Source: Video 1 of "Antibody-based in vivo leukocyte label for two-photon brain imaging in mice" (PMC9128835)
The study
The authors inject fluorescent anti-CD45.2 antibody (CD45.2 is a leukocyte surface protein) into the blood of wild-type BALB/c mice and image the cortical microvasculature of anaesthetised animals by two-photon microscopy through a cranial window, in healthy mice and in a venous microstroke model.

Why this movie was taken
It belongs to the basic description of the label in superficial cortical vessels, apparently without stroke. Red should be CD45.2 antibody conjugated to Alexa 594 (0.4 mg/kg, one retro-orbital injection); grey should be Alexa 680-dextran in the blood plasma. The paper notes, for another figure, that irregular hazy red areas are autofluorescence. The bright white patches are not explained. Single panel, 10 frames; frame interval not stated, no clock printed. Scale bar 50 µm.

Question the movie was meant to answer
What does the injected antibody mark in and around these vessels, how clearly are shapes outlined, and what do the marked objects do over time?

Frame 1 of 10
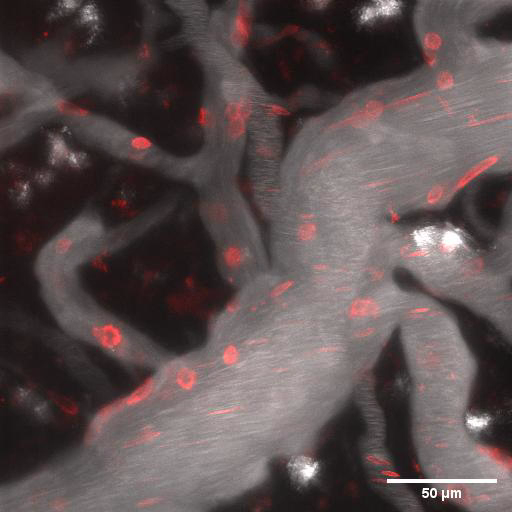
These are superficial cortical vessels, probably venules, with side branches joining a trunk roughly 60–70 µm wide. Plasma carries the dextran, while red cells exclude it and pass as dark streaks, so the fine striping across the lumens indicates flowing blood. Leukocytes travel in this stream; in venules elsewhere, some are pushed to the wall, where selectins let them roll and integrins let them arrest or crawl. Injected antibody should bind CD45.2 on the outer membrane of any leukocyte that blood reaches, and the movie asks which cells it marks and how they behave.

Many leukocytes are already labelled. Several appear as rings about 8–11 µm across, in a side branch and near the trunk's edge, as expected for a surface protein seen in optical section. Their intact outlines mean they move slowly relative to the scan, so they may be rolling or arrested. Thin labelled dashes within the trunk are probably leukocytes in free flow, smeared as they cross the scan lines. Elongated cells lie along the wall; they could be flattened, crawling or perivascular, and one frame cannot decide. Hazy extravascular signal may be autofluorescence, and the bright patches remain unidentified. Dextran stays largely within vessel outlines, with no obvious leak.

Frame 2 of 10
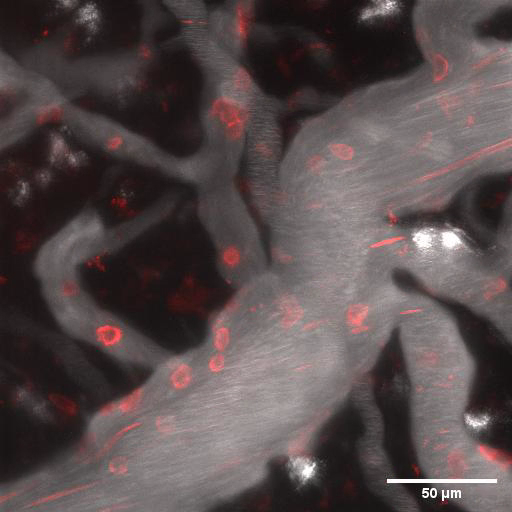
The leukocytes now separate by how firmly the vessel wall holds them. The ring-shaped cell in the curved side branch has barely moved, nor has a rounder one in the branch nearer the trunk, so both are probably arrested, with integrins the likely anchor. A ring at the trunk's edge has shifted only about 3 µm, compatible with crawling or very slow rolling. Other cells have probably moved farther: a faint one in the curved branch reappears about 20 µm nearer the trunk, and one near the trunk's edge about 8 µm along the wall, though one interval cannot exclude replacement. In the upper-left branch, two labelled cells reappear about 12 µm farther from the trunk. If they are the same cells, blood there runs away from this trunk, perhaps through a connection to another vessel; otherwise they have been replaced.

The elongated cell on the trunk's wall near the bright patches is gone, so it was probably a moving leukocyte stretched by the scan, not a perivascular resident; free-flow streaks in the trunk are also entirely new. By contrast, small irregular marks outside the vessels stay fixed, fitting resident cells or autofluorescence. Dextran still stays within the lumens.

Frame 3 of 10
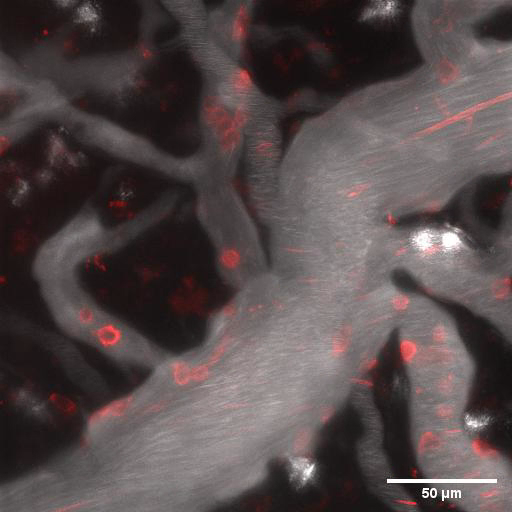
The wall is keeping a few leukocytes in place while others roll past. The ring-shaped cell in the curved branch and the rounder one nearer the trunk have now stayed put through three frames, strengthening the case for arrest. The fainter cell upstream in the curved branch has advanced another 15 µm or so toward the trunk, closing on the arrested ring; a second step the same way makes rolling more likely than replacement.

On the trunk's edge, one ring is almost unmoved and a second cell now abuts it, perhaps a neighbour that moved about 9 µm along the wall. Where the right-hand branches enter, a broad labelled cell may have shifted about 15 µm down the trunk, now smeared, as a faster-moving cell would be. A compact labelled patch in the upper branch now shows several outlines, suggesting clustered leukocytes.

Both cells followed in the upper-left branch have left their positions, so whether they rolled or were swept away stays open. New cells appear in the lower-right branch, one bright at its wall, but their adhesion is untested. Extravascular marks remain fixed.

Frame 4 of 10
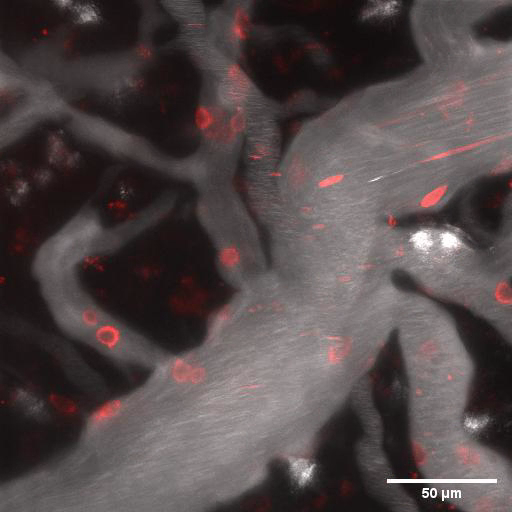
The vessel wall's hold on leukocytes differs from cell to cell. The ring in the curved branch and the rounder cell nearer the trunk remain in place through a fourth frame, again favouring arrest. The fainter cell behind that ring has advanced only about 3 µm, against 15–20 µm in each earlier interval. If it is one cell, it has slowed sharply, perhaps as integrins engage or because the arrested ring lies in its path.

The pair on the trunk's edge persists, making adhesion of the second cell more likely. The smeared cell in the trunk has moved only about 4 µm downstream, so it too seems slowed by the wall. By contrast, the bright wall cell in the lower-right branch is gone, so it was only transiently held or passing. In the upper branch, leukocytes still crowd together, with a bright outline now at the wall.

Two strongly labelled, spindle-shaped cells appear in the trunk, about 17 and 24 µm long and aligned with flow; they are probably moving leukocytes stretched by scanning rather than truly elongated. Extravascular marks stay fixed, and dextran shows no new leak.

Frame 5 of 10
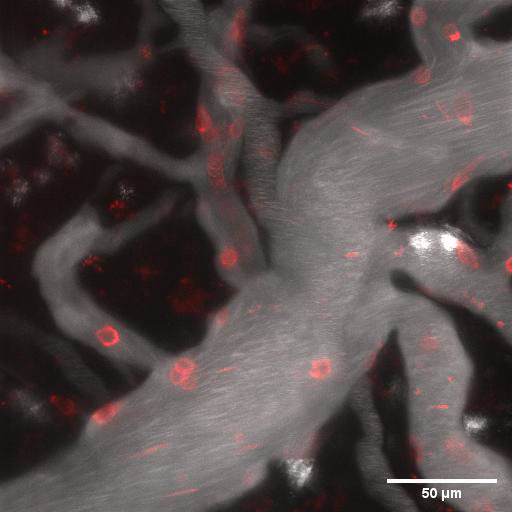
Leukocyte adhesion is loosening at some sites while other cells stay anchored. The ring in the curved branch and the rounder cell nearer the trunk hold for a fifth frame, but the fainter cell behind the ring has gone. This weakens my idea that its integrins were engaging; its slowing was probably a brief pause, if it was one cell.

The pair on the trunk's edge persists but now overlaps more closely, with the second cell's outline shifted about 5 µm around its neighbour, so that cell remains loosely held. The upper-branch group is rearranging: its bright round cell looks tapered but has moved only about 2 µm, and a faint, elongated outline lies nearly 20 µm nearer the trunk, perhaps a member of the group that rolled on.

Within the trunk, the smeared cell has probably moved on about 11 µm downstream and shows as a clear ring, supporting rolling on the wall above or below the imaging plane. Both spindle-shaped cells have left their positions, supporting transit. New leukocytes have entered the upper-right tributary.

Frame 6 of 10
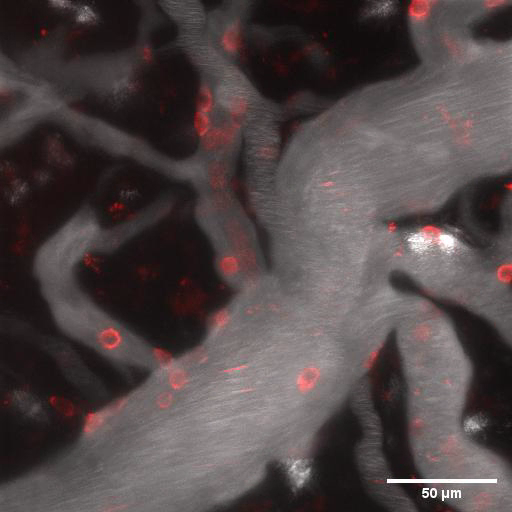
Rolling now looks like the main behaviour of the wall-associated leukocytes, with few truly fixed. The outlined cell in the trunk has moved about 7 µm farther down the vessel as a clear ring, supporting rolling on the wall above or below the imaging plane. A cell on the trunk's lower-left wall has advanced 5–7 µm the same way, a hazy cell in the lower-right branch about 6 µm toward the trunk, and one beside the bright patches may have gone about 20 µm toward it. This shared direction fits side branches draining into a venule.

The overlapping pair at the trunk's edge has separated, with two rings now about 11 µm apart, probably as shear broke the second cell's weak bonds. The curved-branch ring still holds to within 2 µm, but the rounder cell near the trunk has slipped roughly 3 µm downstream, so "arrested" was too firm for it.

The upper-branch group persists: two outlined cells now abut at its wall, the lower one where the bright cell already stood, so the upper is probably a new arrival.

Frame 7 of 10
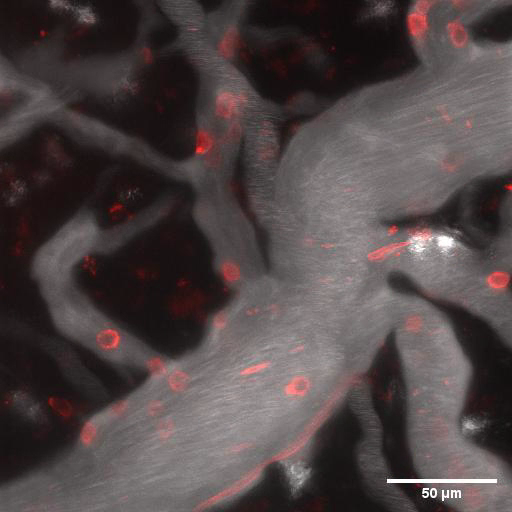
Leukocytes at the wall now span a wide range of speeds, from fixed to fast transit. A labelled band about 100 µm long has appeared along the trunk's lower-right wall, beginning near where a wall-associated cell has just disappeared. It is probably one leukocyte, perhaps that cell, released and swept downstream, its outline drawn out because it kept pace with the advancing scan. A resident perivascular cell is unlikely to appear at this length within one interval, though the next frame must show it gone. A shorter, double-edged shape beside the bright patches is probably also a stretched moving cell.

Slower cells keep drifting downstream: the outlined cell in the trunk moves about 5 µm, a little less than before, the hazy cell in the lower-right branch 5–6 µm, and the cell in the right-hand branch about 4 µm toward the trunk. The curved-branch ring still holds, while the rounder cell slips another 3 µm. The abutting pair in the upper branch has parted, leaving one bright cell about 9 µm nearer the trunk, so that contact was brief.

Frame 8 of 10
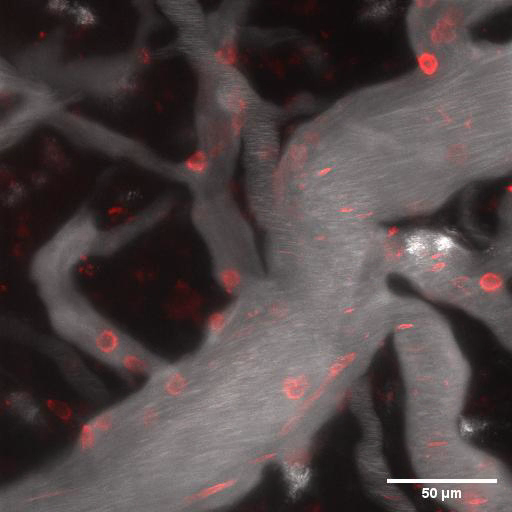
Leukocytes are rolling unevenly, alternating between slips and pauses, as expected when selectin bonds form and break under shear. The strongly labelled ring now at the mouth of the upper-right tributary is probably the cell seen about 18 µm upstream, and a bright cell in the upper branch has moved about 8 µm toward the trunk. The right-hand branch cell advances about 3 µm, as does the rounder cell near the trunk. A faint ring just downstream of the trunk's edge, probably the cell that left the pair there, moves on about 4 µm. By contrast, the outlined trunk cell has shifted less than 1 µm, so it has nearly paused. The curved-branch ring still holds. Another cell lies between it and the trunk, about 10 µm up the branch from one that was at the branch mouth; that direction opposes the earlier rolling, so it is probably a different cell, or one crawling.

The long wall band and the double-edged shape have gone, supporting moving cells over perivascular residents. A new streak, about 50 µm long, lies inside the lumen, probably another leukocyte in transit. Faint, broad labelled shapes at the trunk's bend may be wall-associated leukocytes out of focus; their adhesion is untested.

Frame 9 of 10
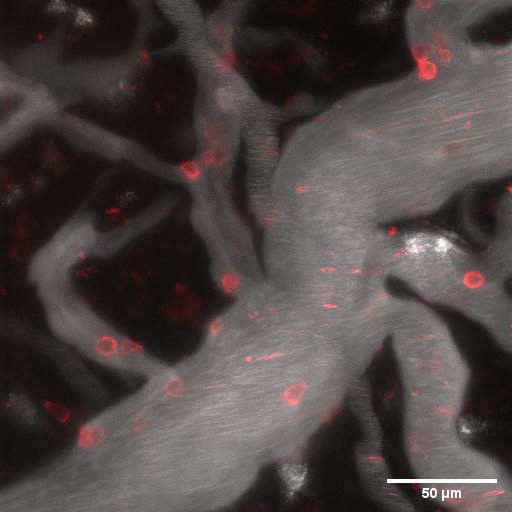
Wall-bound leukocytes keep up stop-and-go motion, with neighbouring cells out of step. The right-hand branch cell has sped up, covering about 7 µm toward the trunk against roughly 3 µm before, yet its ring remains crisp. The rounder cell near the trunk has nearly paused, and the curved-branch ring still holds apart from a small shift that tissue motion could explain. A labelled cell now touches that ring at the opposite wall from the one seen just downstream, so the two may be different cells. Such differences probably reflect local selectin-bond turnover rather than a change in overall flow.

The outlined trunk cell shifts only about 2 µm and is now drawn out on its upstream side, as a membrane tether might do under shear, though scanning a moving cell could also distort it. The faint ring released from the trunk's edge rolls on about 5 µm, while a cell on the lower-left wall has stayed within about 1 µm.

At the upper-right tributary's mouth, the bright ring has slowed to about 3 µm and a second strongly labelled cell abuts it, probably a new arrival. The 50 µm streak has gone, supporting transit, and the faint shapes at the trunk's bend have also vanished, arguing against firm adhesion there.

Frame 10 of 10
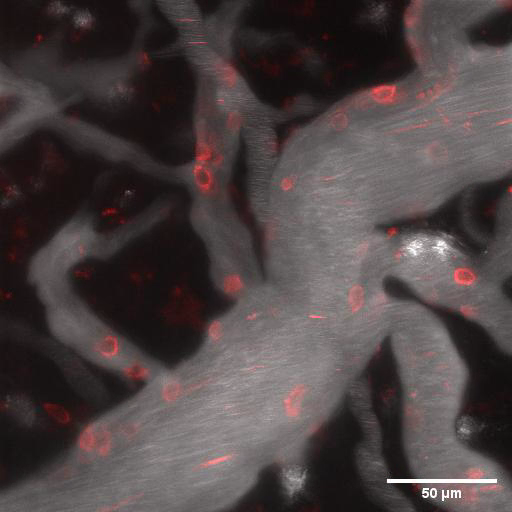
The upper-right tributary is delivering rolling leukocytes into the trunk. The bright ring paused at its mouth has gone, and a similarly bright cell now sits about 21 µm downstream on the trunk's wall. It was probably released as selectin bonds broke, then slowed again on the trunk endothelium. A faint labelled arc curves from the mouth into the trunk, probably moving cells following the entering stream. The cell that abutted the ring is no longer there, so that contact was brief.

Elsewhere, stop-and-go motion continues. The right-hand branch cell slows to about 4 µm. The cell touching the curved-branch ring is gone and one lies about 11 µm away, mostly across the branch at the other wall, so it is probably a different cell or one crawling, not simple rolling. The ring itself stays within about 1.5 µm, making it the best candidate for integrin-mediated arrest, although its small shifts toward the trunk could be slow crawling. On the lower-left wall, two cells now sit side by side, the first still within 1 µm of its place. The outlined trunk cell moves about 3 µm and is more elongated and irregular; shear deformation or scan distortion could explain this.

Small extravascular marks remain fixed, and no leukocyte has visibly crossed a vessel wall in these ten frames.

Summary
Blood-borne leukocytes sort into free-flowing, rolling and long-held cells as venules drain into a trunk. Dextran-filled plasma carries them, and the endothelium holds some back, probably through selectins, with integrins for the firmest. Times are frame numbers only, so speeds are unknown.

Stop-and-go motion runs through the whole movie. In frames 1–4 a faint cell in the curved branch moves about 20, 15, then 3 µm toward the trunk. From frame 3, perhaps from frame 1, one trunk cell goes more than 30 µm downstream, with steps from 11 to under 1 µm. In frames 6–10 the right-hand branch cell advances about 17 µm, a ring released from the trunk's edge keeps rolling, and a bright cell probably passes from the upper-right tributary onto the trunk wall. Fleeting dashes and spindles cross the trunk throughout.

The tissue itself drifts about 5 µm, so my smallest "slips" are uncertain. Allowing for this, the rounder branch cell moves about 9 µm over the movie and the ring on the trunk's edge ends about 4 µm away. The curved-branch ring creeps 3–4 µm toward the trunk, so it could be crawling. I see no dextran leak or wall crossing.

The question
The movie answers it partly. The antibody marks cells of leukocyte size in the blood and at the vessel wall. Slow cells have clear, rim-like outlines (curved branch, frames 3 and 6; right-hand branch, frames 9 and 10), fitting a surface label. Fast cells become streaks whose shape cannot be trusted (frames 1, 4, 7), and out-of-focus cells stay hazy. Over time, cells pass, roll, pause, touch briefly or remain held. Specificity for CD45.2, cell type and the adhesion molecules are not shown. Fixed hazy marks outside vessels may be autofluorescence, and unknown intervals leave many identities between frames uncertain.

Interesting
1. Slow and held leukocytes are numerous for an apparently healthy cortex. In sham-operated mice, other work finds some rolling in surface venules but no other interactions there, and none in arterioles [PMC3610295]. Here too they concentrate in venule-like vessels, while the narrow striped vessel beside the upper branch, perhaps an arteriole, shows mainly dashes. Window surgery may have activated venular endothelium. The pattern is fairly clear, the cause a guess. Compare thinned-skull and long-healed windows, block P-selectin, and identify arterioles by flow direction.

2. One outlined, labelled cell sits outside the visible lumens beyond the trunk's lower-left wall and moves only with the tissue, in all ten frames. It could be a perivascular macrophage, a leukocyte in an unperfused or out-of-plane vessel, or autofluorescence. Position is clear, identity unknown. Use z-stacks, pre-injection images, isotype control and CD206 staining.

3. Rim brightness differs between in-focus cells (faint and bright rings, frame 3). Leukocyte classes may carry different amounts of CD45.2, but depth could explain it; confidence is low. The held curved-branch ring also dims by about a third while fixed extravascular marks largely do not, so bleaching or a small focus shift affects such comparisons. Co-label Ly6G, Ly6C and CD3, with z-stacks and blood cytometry.

